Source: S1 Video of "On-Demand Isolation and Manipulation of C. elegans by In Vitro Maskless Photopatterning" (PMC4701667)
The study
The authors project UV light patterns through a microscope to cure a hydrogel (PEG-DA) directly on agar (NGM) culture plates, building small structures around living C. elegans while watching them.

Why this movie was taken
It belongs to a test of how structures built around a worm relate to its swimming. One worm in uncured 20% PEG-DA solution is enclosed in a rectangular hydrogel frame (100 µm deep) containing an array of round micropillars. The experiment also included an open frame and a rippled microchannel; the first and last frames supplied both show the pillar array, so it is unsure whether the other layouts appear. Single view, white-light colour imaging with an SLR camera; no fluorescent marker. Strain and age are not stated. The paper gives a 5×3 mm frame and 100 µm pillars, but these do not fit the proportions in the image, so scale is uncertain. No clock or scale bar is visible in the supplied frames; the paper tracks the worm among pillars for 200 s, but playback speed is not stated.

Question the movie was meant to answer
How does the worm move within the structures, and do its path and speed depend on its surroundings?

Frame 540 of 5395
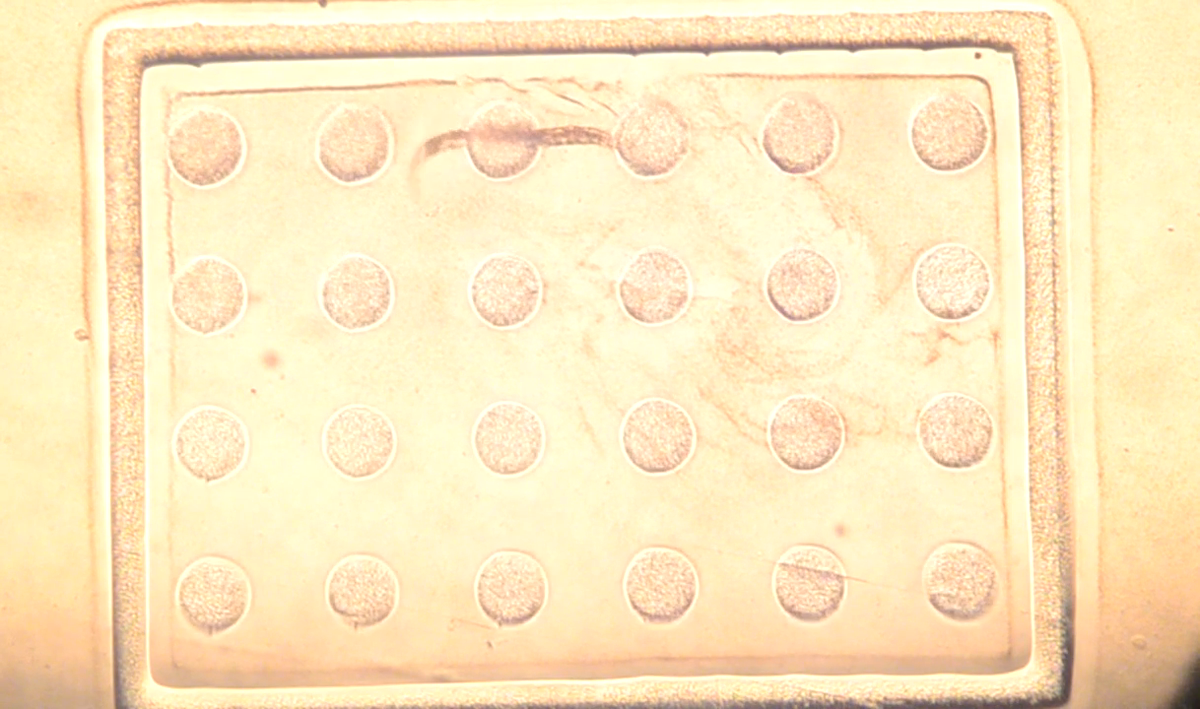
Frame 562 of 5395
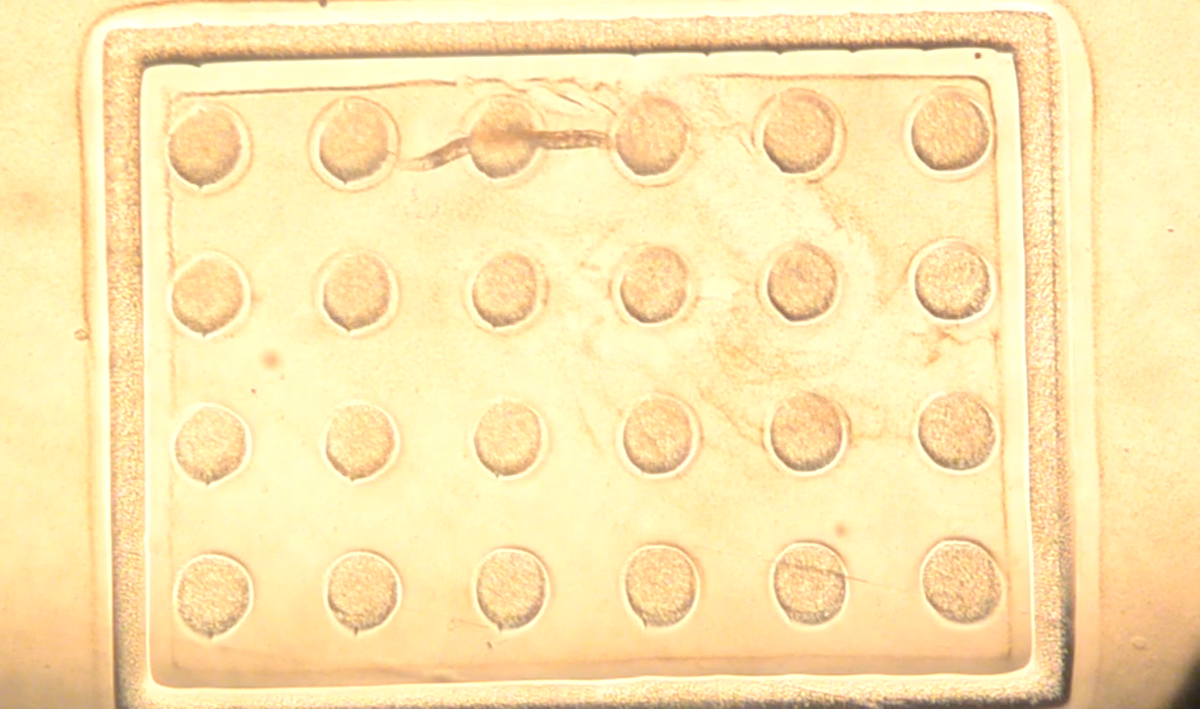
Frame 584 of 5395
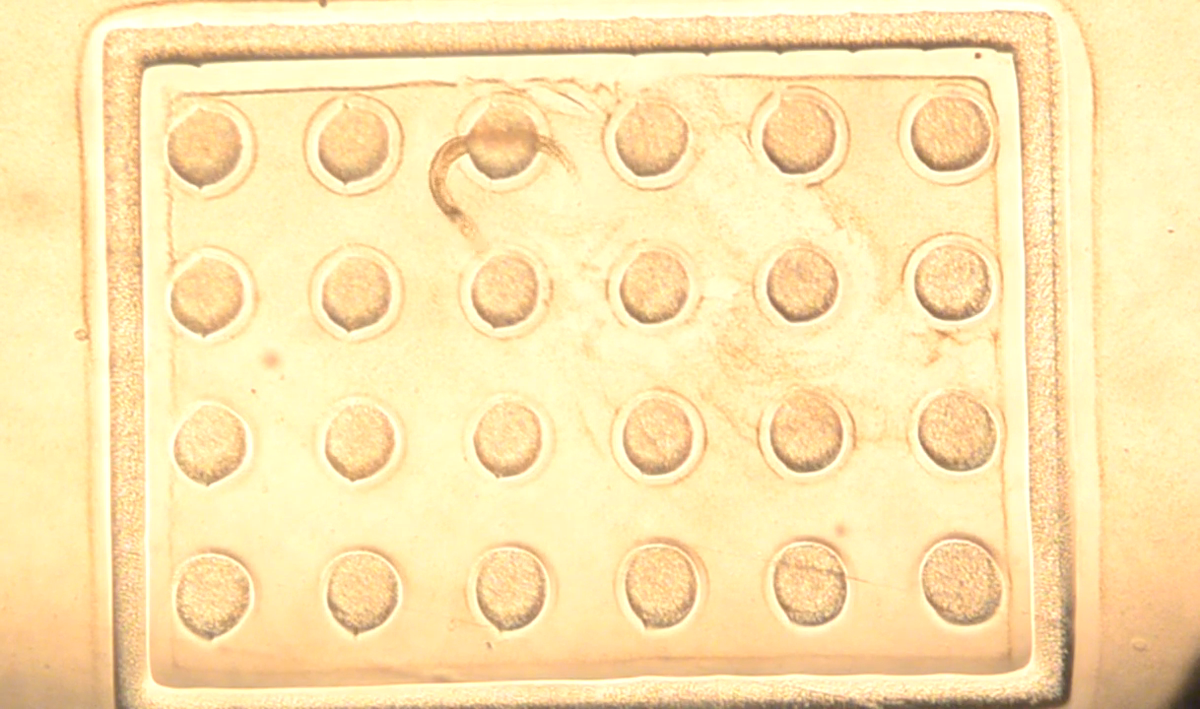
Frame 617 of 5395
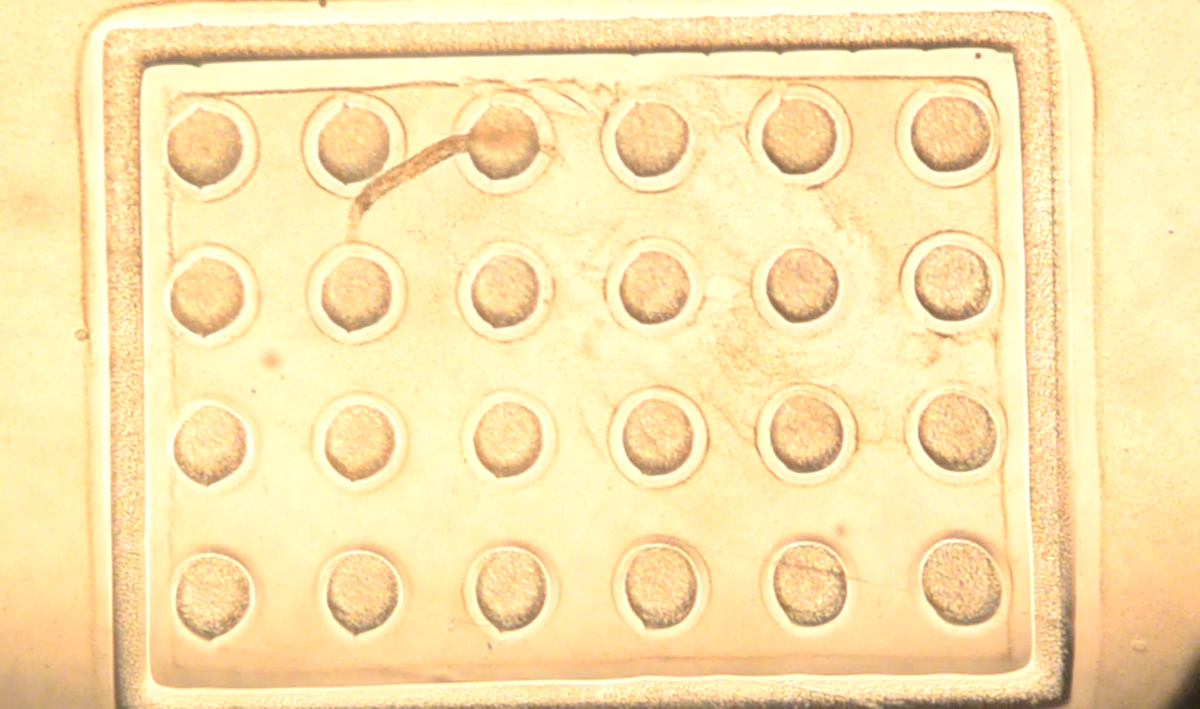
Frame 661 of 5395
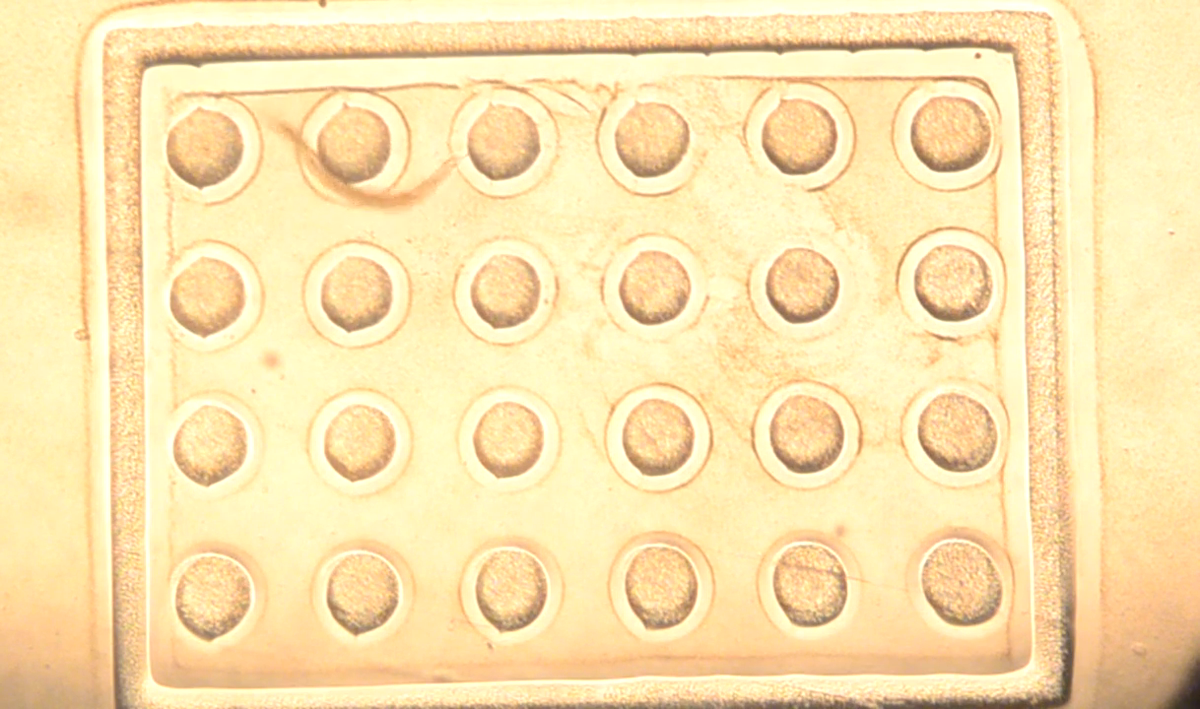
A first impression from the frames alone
Pale rings spread from every post and leave concave grainy islands between them. Seen: a narrow rim at 540 becomes a wide pale ring with a sharp dark outer edge by 727 to 870. Spreading slows, the edges turn ragged from about 1084, and by about 2100 to 3029 grainy patches remain only between rings, with concave sides. Rings widen earlier and more at some posts than others. The earlier curved streaks fade over the same period. Inference: this geometry fits liquid menisci held at each post while the film between them drains or dries toward the agar. Diffusion of unreacted precursor, gel swelling that lifts the post edge, or focus drift are alternatives; unequal spreading with a sharp moving edge argues against focus alone. The background does not mention it, yet it would change the drag and surface tension acting on the worm.

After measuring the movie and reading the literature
Pale halos grow around freshly cured gel posts
In one movie a pale sharp-edged halo spreads from each freshly cured gel post and wall and then slows strongly; it may be a liquid pocket held open between soft agar and the coverslip, but the gap itself was never measured, and it is a property of the chamber and not of the worm.

What cannot be tested comes first: no file gives gap height, a side view or a refocused image, so the cause of the rings is inferred. Against a general effect, S3, the only other movie showing curing, has no spreading ring in 4 of 4 line kymographs; its edges move inward. S2 and S4 start too late.

The observation itself holds. In the blue channel, where the image is not clipped, a pale ring with a dark rim grows from the posts after curing. The edge was tracked at 22 of 24 posts and grew by more than 5 px in all 22. The median goes from 47.5 px at frame 622 to 57.5 at 856 and 64.5 by about 1800, around posts of radius about 39 px. A saturating curve beats or ties a power law in 21 of 22 posts, but 8 of 22 still creep outward late, so the rings slow strongly without all stopping.

The reader missed a useful control. The rectangular wall, cured about 480 frames before the posts, grows the same band from its own curing, with a moving edge at 7 of 7 wall strips, faint at the bottom. The trigger is local; one general drying would not by itself do this. Focus drift is unlikely: dust and wall contrast are steady while rings grow most, and walls, posts and dust shift by 0.3 px or less.

The proposed menisci are partly right. Fig 1b shows a coverslip over the liquid and the text speaks of curing from cover slip to agar, so a free air surface is unlikely, although S1 Fig shows no cover and its presence throughout is inferred.

I favour, at about even odds, liquid pockets held open between glass and agar by the gel. One event supports it. As the worm's head worked past the left wall, a dark front spread to x=8 and faded after it withdrew. Texture there stayed low (2.20) while 5 of 5 control windows rose, then climbed to 4.24. A second prediction failed: islands the worm visited did not lose more grain than others (4 of 8 against 5 of 7), so my earlier claim that it rubs them out is withdrawn. Evidence for post swelling is weak.

The paper pictures the rings but does not discuss them in the text read. Passages read in blister theory and hydrogel pillar papers cover related mechanics, not this case. This is a chamber effect of modest interest. Whether it alters swimming was not tested.

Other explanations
Probabilities are judgements.
1. Free-surface meniscus with a draining or drying film, 0.2. For: concave islands; grain rising outside the frame; pale patch around the worm fits this too. Against: coverslip in Fig 1b and text. General drainage alone would not give each structure its own start, though each new post could start a new meniscus.
2. Change in the agar or its interface around the gel (swelling, cure stress, solvent exchange) with no gap, 0.2. For: local start, slowing, continued creep; PEG-DA enters agar. Against: the single worm-made patch and its decay. Agar displacement could not be measured.
3. Precursor depleted by diffusion, 0.06. For: early slope about 0.5. Against: sharp dark edge that survives nearby thrashing; saturation fits better in 21 of 22.
4. Focus, exposure or editing, 0.04. For: image drift up to about 6 px and falling post and wall contrast late. Against: dust and wall contrast steady over 559-856, when rings grow most; shifts of 0.3 px or less on walls, posts and dust over 595-856.

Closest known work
PMC4701667 (source, opened): nearest. Same rings pictured, coverslip and incomplete cure described. Left as new: the growth curve and its start at each cure.
PMC11509746 (passages read): theory of the shaft-loaded blister test. Same: a local load opens a debonded area whose size reflects elasticity against adhesion. Differs: thin film on substrate, no liquid, hydrogel or time course in those passages.
PMC6318584 (passages read): UV-cured hydrogel pillar arrays in channels that swell or shrink. Differs: smart gels driven by pH, no agar and no halo in those passages.
Abstract only: PMC7463524 (pressurised blister), PMC8222397 (dewetting holes on pillar arrays).
Seven searches found nothing on halos around PEG-DA cured on agar; weak evidence of absence.

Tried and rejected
- Worm wiping grain off islands: tested and not supported (4 of 8 visited fell, 5 of 7 unvisited fell). Withdrawn.
- 'Rings stop': narrowed to 'slow strongly', since 8 of 22 creep on.
- Edge tracking before about frame 620 is unreliable; posts 5 and 15 untracked; posts 0, 3 and 4 fit poorly or jump.
- First texture measure mixed in the dark edge; replaced.
- Agar speck registration incoherent.
- Automatic edge reading at y 360-390 returned the window border; kymograph read instead.
- Scale: Fig 3b axes and Fig 3a bar disagree, so lengths stay in pixels. Frame rate not given; at 24-30 fps tau would be 10-12.5 s if real time.

